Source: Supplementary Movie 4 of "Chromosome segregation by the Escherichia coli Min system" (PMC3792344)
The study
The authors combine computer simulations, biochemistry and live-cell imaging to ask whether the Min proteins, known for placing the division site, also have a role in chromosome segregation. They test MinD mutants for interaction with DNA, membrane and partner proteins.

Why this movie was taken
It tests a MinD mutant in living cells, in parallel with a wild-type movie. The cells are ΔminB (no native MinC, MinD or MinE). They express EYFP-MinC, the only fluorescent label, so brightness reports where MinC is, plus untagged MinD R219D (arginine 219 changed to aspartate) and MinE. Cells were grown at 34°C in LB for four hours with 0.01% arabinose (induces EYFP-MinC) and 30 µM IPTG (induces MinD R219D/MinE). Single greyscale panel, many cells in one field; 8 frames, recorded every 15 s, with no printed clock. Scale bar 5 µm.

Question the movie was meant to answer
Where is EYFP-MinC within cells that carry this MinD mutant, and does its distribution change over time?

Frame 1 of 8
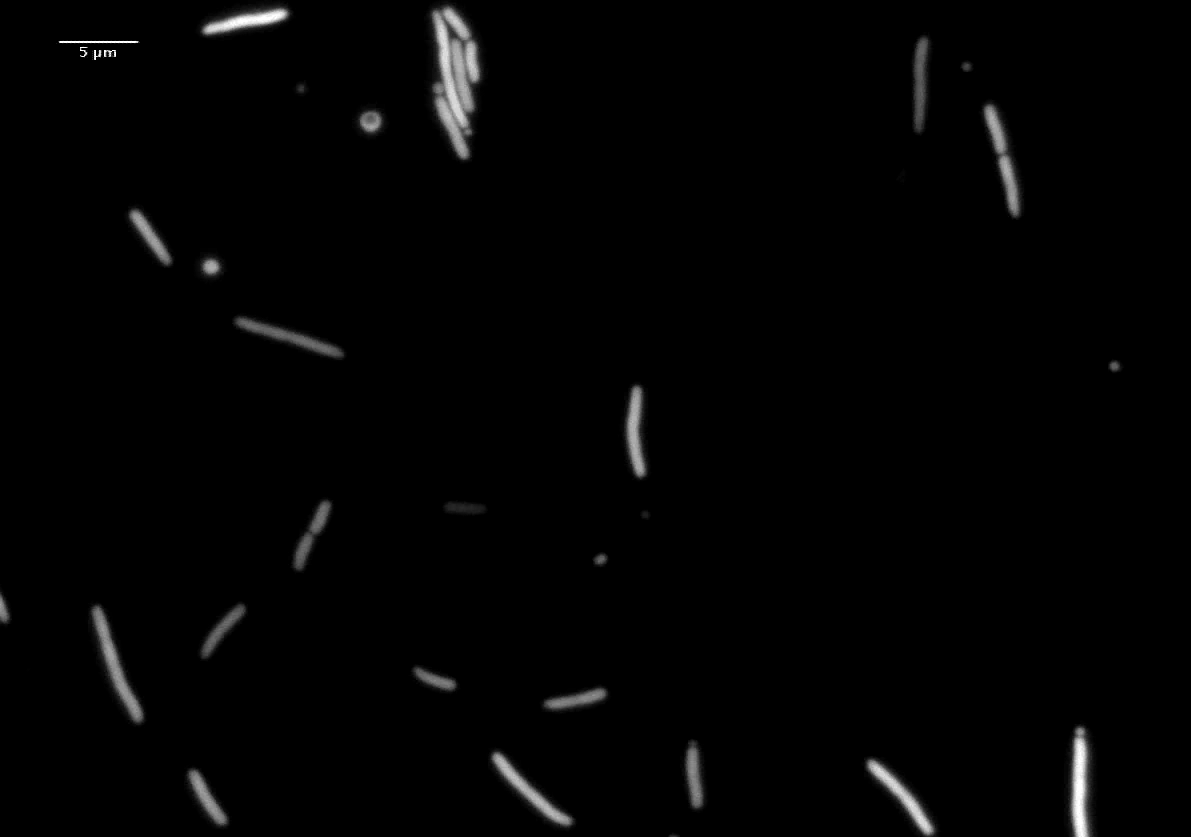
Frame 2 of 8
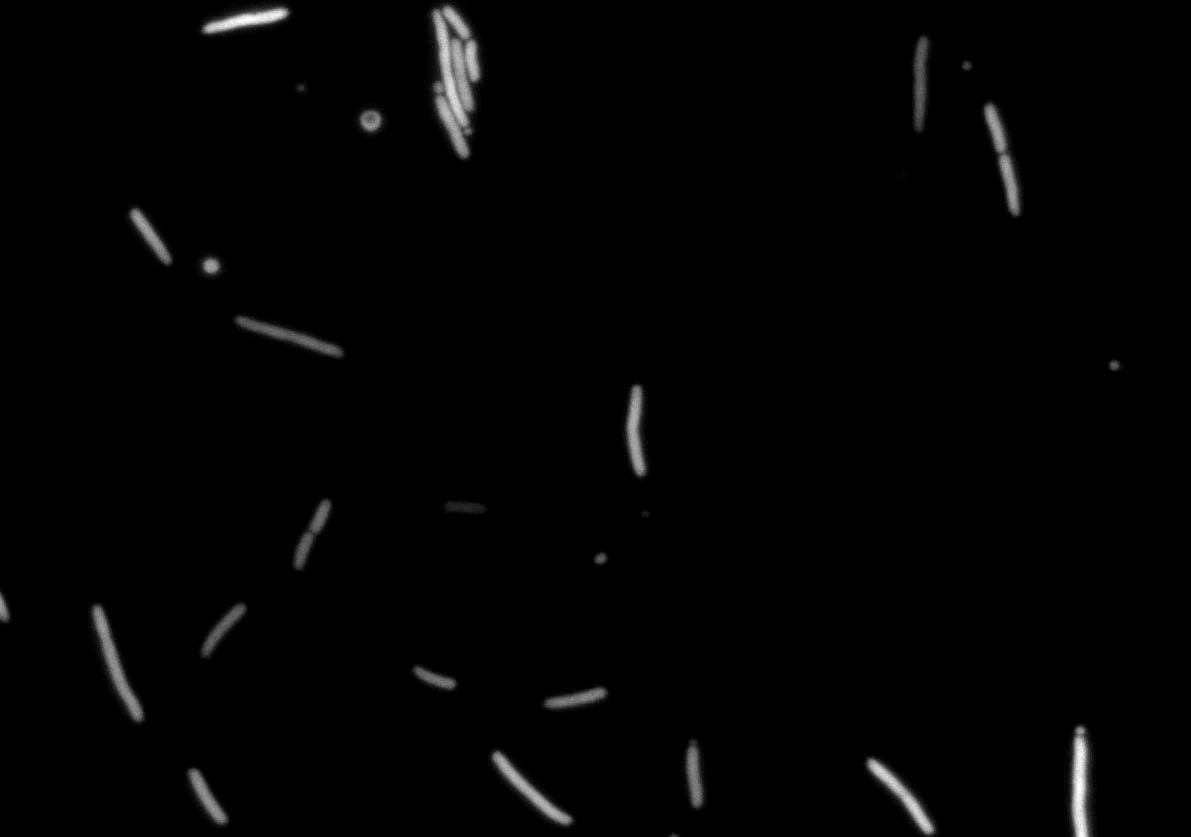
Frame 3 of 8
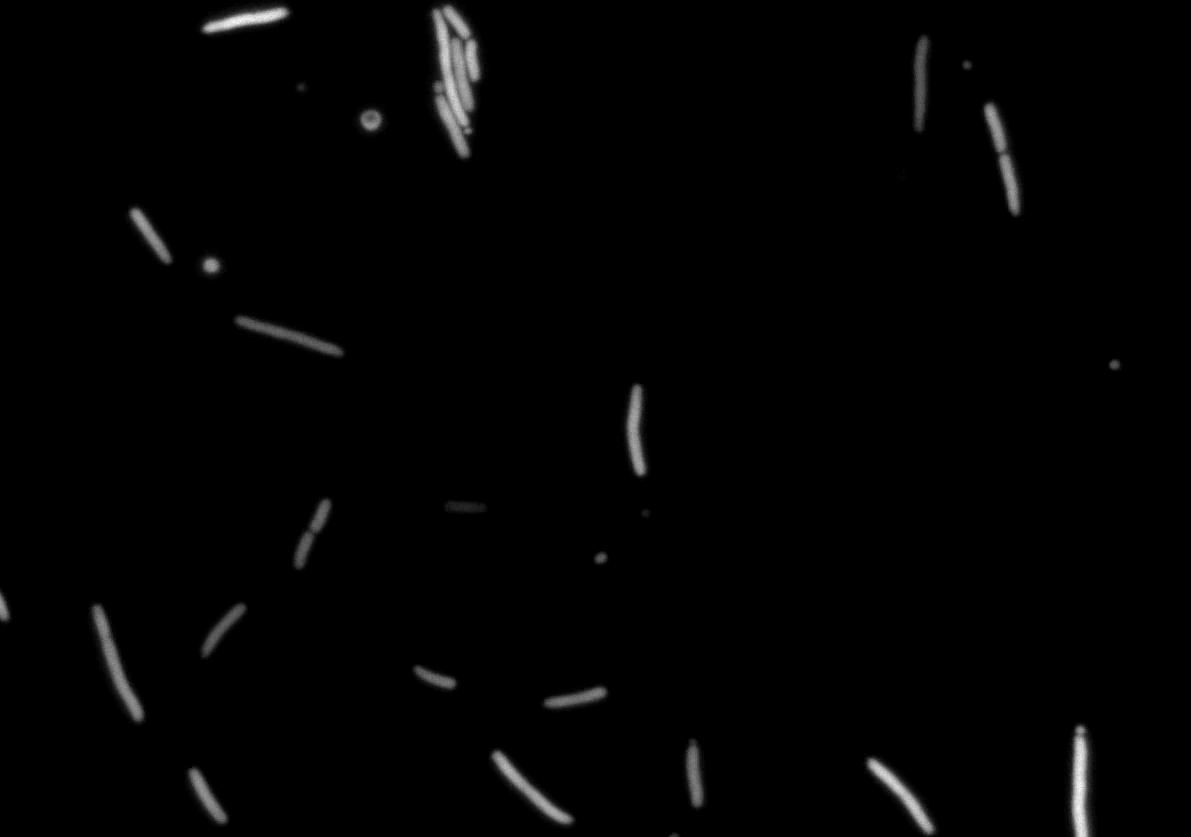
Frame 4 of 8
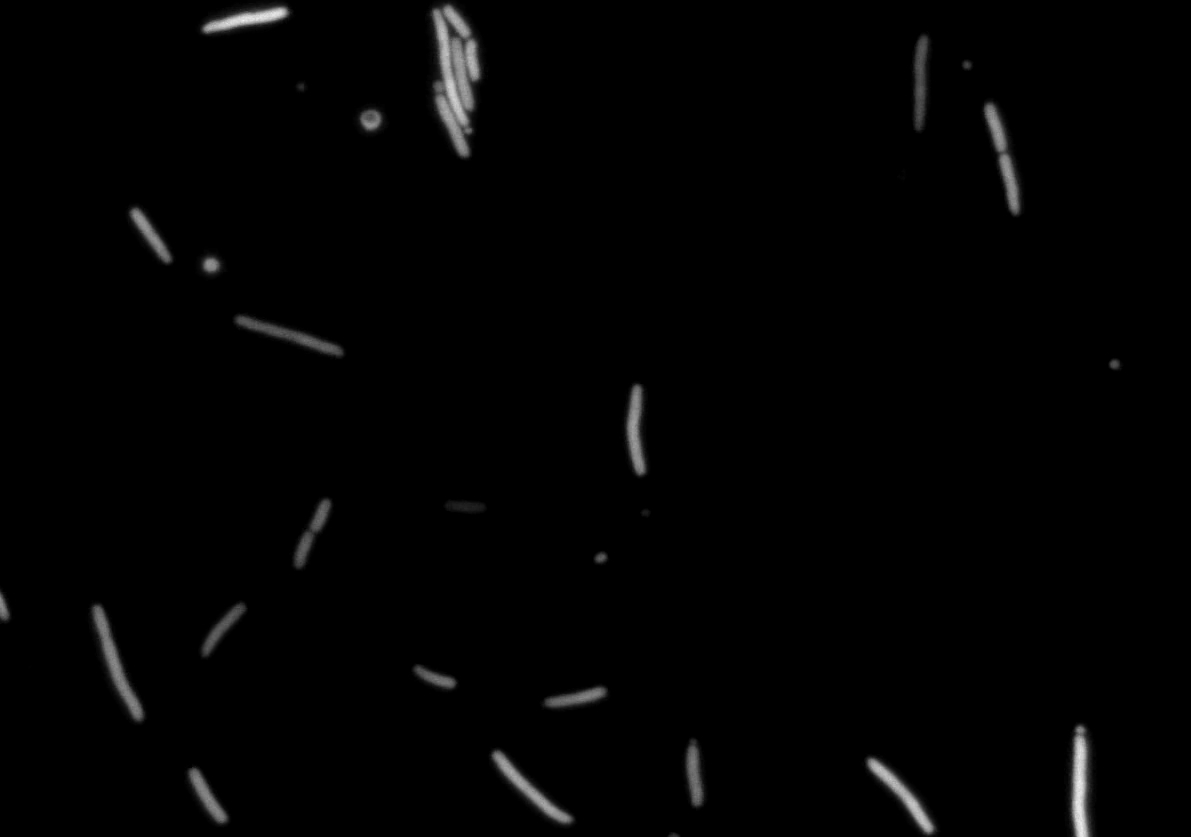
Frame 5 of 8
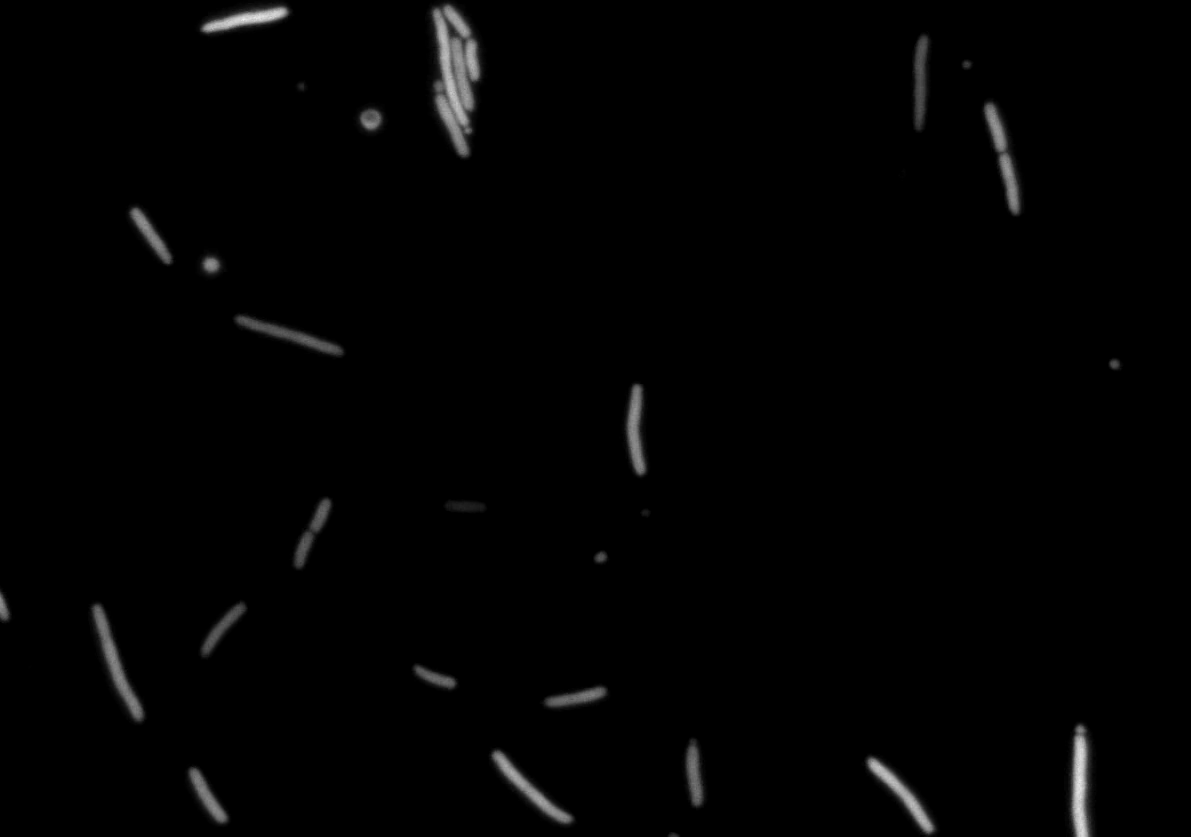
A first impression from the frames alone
MinC appears uncoupled from a Min pattern that may still be running. Seen: EYFP-MinC stays even in every rod for 105 s, highest along the midline, with no cap, focus or band. Notes: in the companion movie with the same mutant, MinE-EYFP lines the membrane and shifts between halves in some cells. Inference: MinD R219D may still bind membrane and engage MinE but fail to recruit or hold MinC, which would separate the pattern from its division-inhibiting output. The strains differ (no MinC and a tagged MinE there), so untagged MinE might instead strip this MinD or displace MinC more fully here.

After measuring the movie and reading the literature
MinC stays evenly spread with MinD R219D
In 16 of 16 measured bacteria carrying a MinD mutant, the division inhibitor MinC showed no detectable pattern, whereas in a separate strain with the same mutant a tagged MinE moved between cell halves in 5 of 11; the paper already reports this, and no movie shows both behaviours in one cell.

MinD is the membrane ATPase that carries the division inhibitor MinC; MinE chases MinD off the membrane, and the cycle sweeps MinC between the poles. The movie asks whether MinD R219D can still position MinC.

First, what is missing: no movie shows a Min pattern and diffuse MinC in the same cells, and none labels R219D with untagged MinE present. The cause is therefore untested.

Seen: EYFP-MinC had no detectable pattern in 16/16 measured rods. Sign reversals were 0/16, and asymmetry and focus scores stayed below threshold in all. Injected 10% waves were caught in 16/16 rods, 5% waves in 3/16, half-haze foci in 9/16 and 20% foci in 0/16, so small bound pools remain possible. One field of 16 allows up to 17% patterned cells.

Controls: with wild-type MinD at 10 µM IPTG, 6/7 rods fluctuate, often alternating between frames (p=7e-5), so 15 s sampling does not hide MinC movement. The matched 30 µM control is weaker: 3/12 against 0/16, p=0.067, and most of its MinC is also diffuse. The paper itself calls that localization aberrant. With R219D and MinE-EYFP, 5/11 rods reverse, one showing an E-ring-like band. Axial fluctuation in the main movie slightly exceeds its transverse control (0.017 against 0.006).

The source paper states both the observation and the inference that R219D 'might also directly affect MinD binding to MinC'. Fig. 4 and Supplementary Figs 3 and 4 show weakened membrane binding, although R219D is still present in the liposome fraction. No figure opened measures MinC binding.

A later paper, PMC7276532, shows that eYFP weakens MinE: 95.6% of MinC displaced by MinE at 1 µM, 42.4% by MinE-EYFP. That was with wild-type MinD. Movie 3's pattern was thus driven by a weaker MinE than Movie 4's, so it cannot be assumed to run in Movie 4. My estimates: MinE stripping R219D or MinC 40%, direct MinC defect with a running pattern 35%, excess EYFP-MinC over MinD 20%. Against the first, wild-type MinD keeps some MinC with the same untagged MinE. Against the last, 10 µM wild-type cells with similar haze do fluctuate, though scaling is unknown.

Deciding experiment: labelled R219D with untagged MinE, with and without MinC, and MinC recruitment to liposomes by R219D without MinE. The finding is real but already published; only the tag caveat, which the first reader partly anticipated, is added.

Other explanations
A. Direct MinC-binding defect while a MinD/MinE pattern runs (authors' suggestion, first reader's inference): about 35%. For: MinE-EYFP patterns with R219D in 5/11 rods; MinC and MinE sites on MinD overlap in a structural model (PMC5548801). Against: no MinC-binding assay found; no movie shows the pattern with untagged MinE.
B. Too little R219D for the EYFP-MinC present: about 20%. For: haze about 100 against 25 grey units in the matched wild-type movie, and bound pools below about 10% would be missed; paper says R219D needs higher expression. Against: display scaling unknown; wild-type cells at 10 µM have similar haze (about 89) yet 6/7 fluctuate.
C. Imaging artefact or aliasing: under 5%. Aliasing would leave uneven snapshots, and 10 µM wild-type cells show frame-to-frame alternation at the same interval.
D. R219D inert towards MinE: under 5%, given a check.
A, B and the favoured cause can act together.

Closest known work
PMC3792344 (source, opened): same observation and same proposed cause, unquantified; nothing in the observation is new.
PMC7276532 (opened): eYFP on MinE impairs its displacement of MinC and MinD and causes irregular oscillations at high expression. Same tag issue, wild-type MinD; no R219 passage found. What is left as new is only the application of that caveat to these movies.
PMC5548801 (opened): modelled overlap of MinC and MinE sites; no R219 passage returned.
PMC6771821 (opened): MinC–MinD contacts in Pseudomonas filaments; no residue-219 passage returned.
PMC9262947 (abstract only): MinDE waves without MinC pattern FtsZ in vitro.

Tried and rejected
Bleaching, saturation, drift and repeated frames. Insensitive measurement: injected waves and foci; this set limits and did not exclude weak pools. Hidden membrane layer: transverse profiles exclude only strong enrichment. Aliasing: lag-1 test. A stronger oscillation with R219D than with wild-type MinD in the MinE-EYFP movies (5/11 against 1/8) is not significant (p=0.18). Minicell counting not used: small fields, and some round bodies, including bright blobs in s3, are not clearly minicells. Cross-movie brightness not used as evidence of expression. A pooled pattern test crashed in a check and was replaced by bounds.

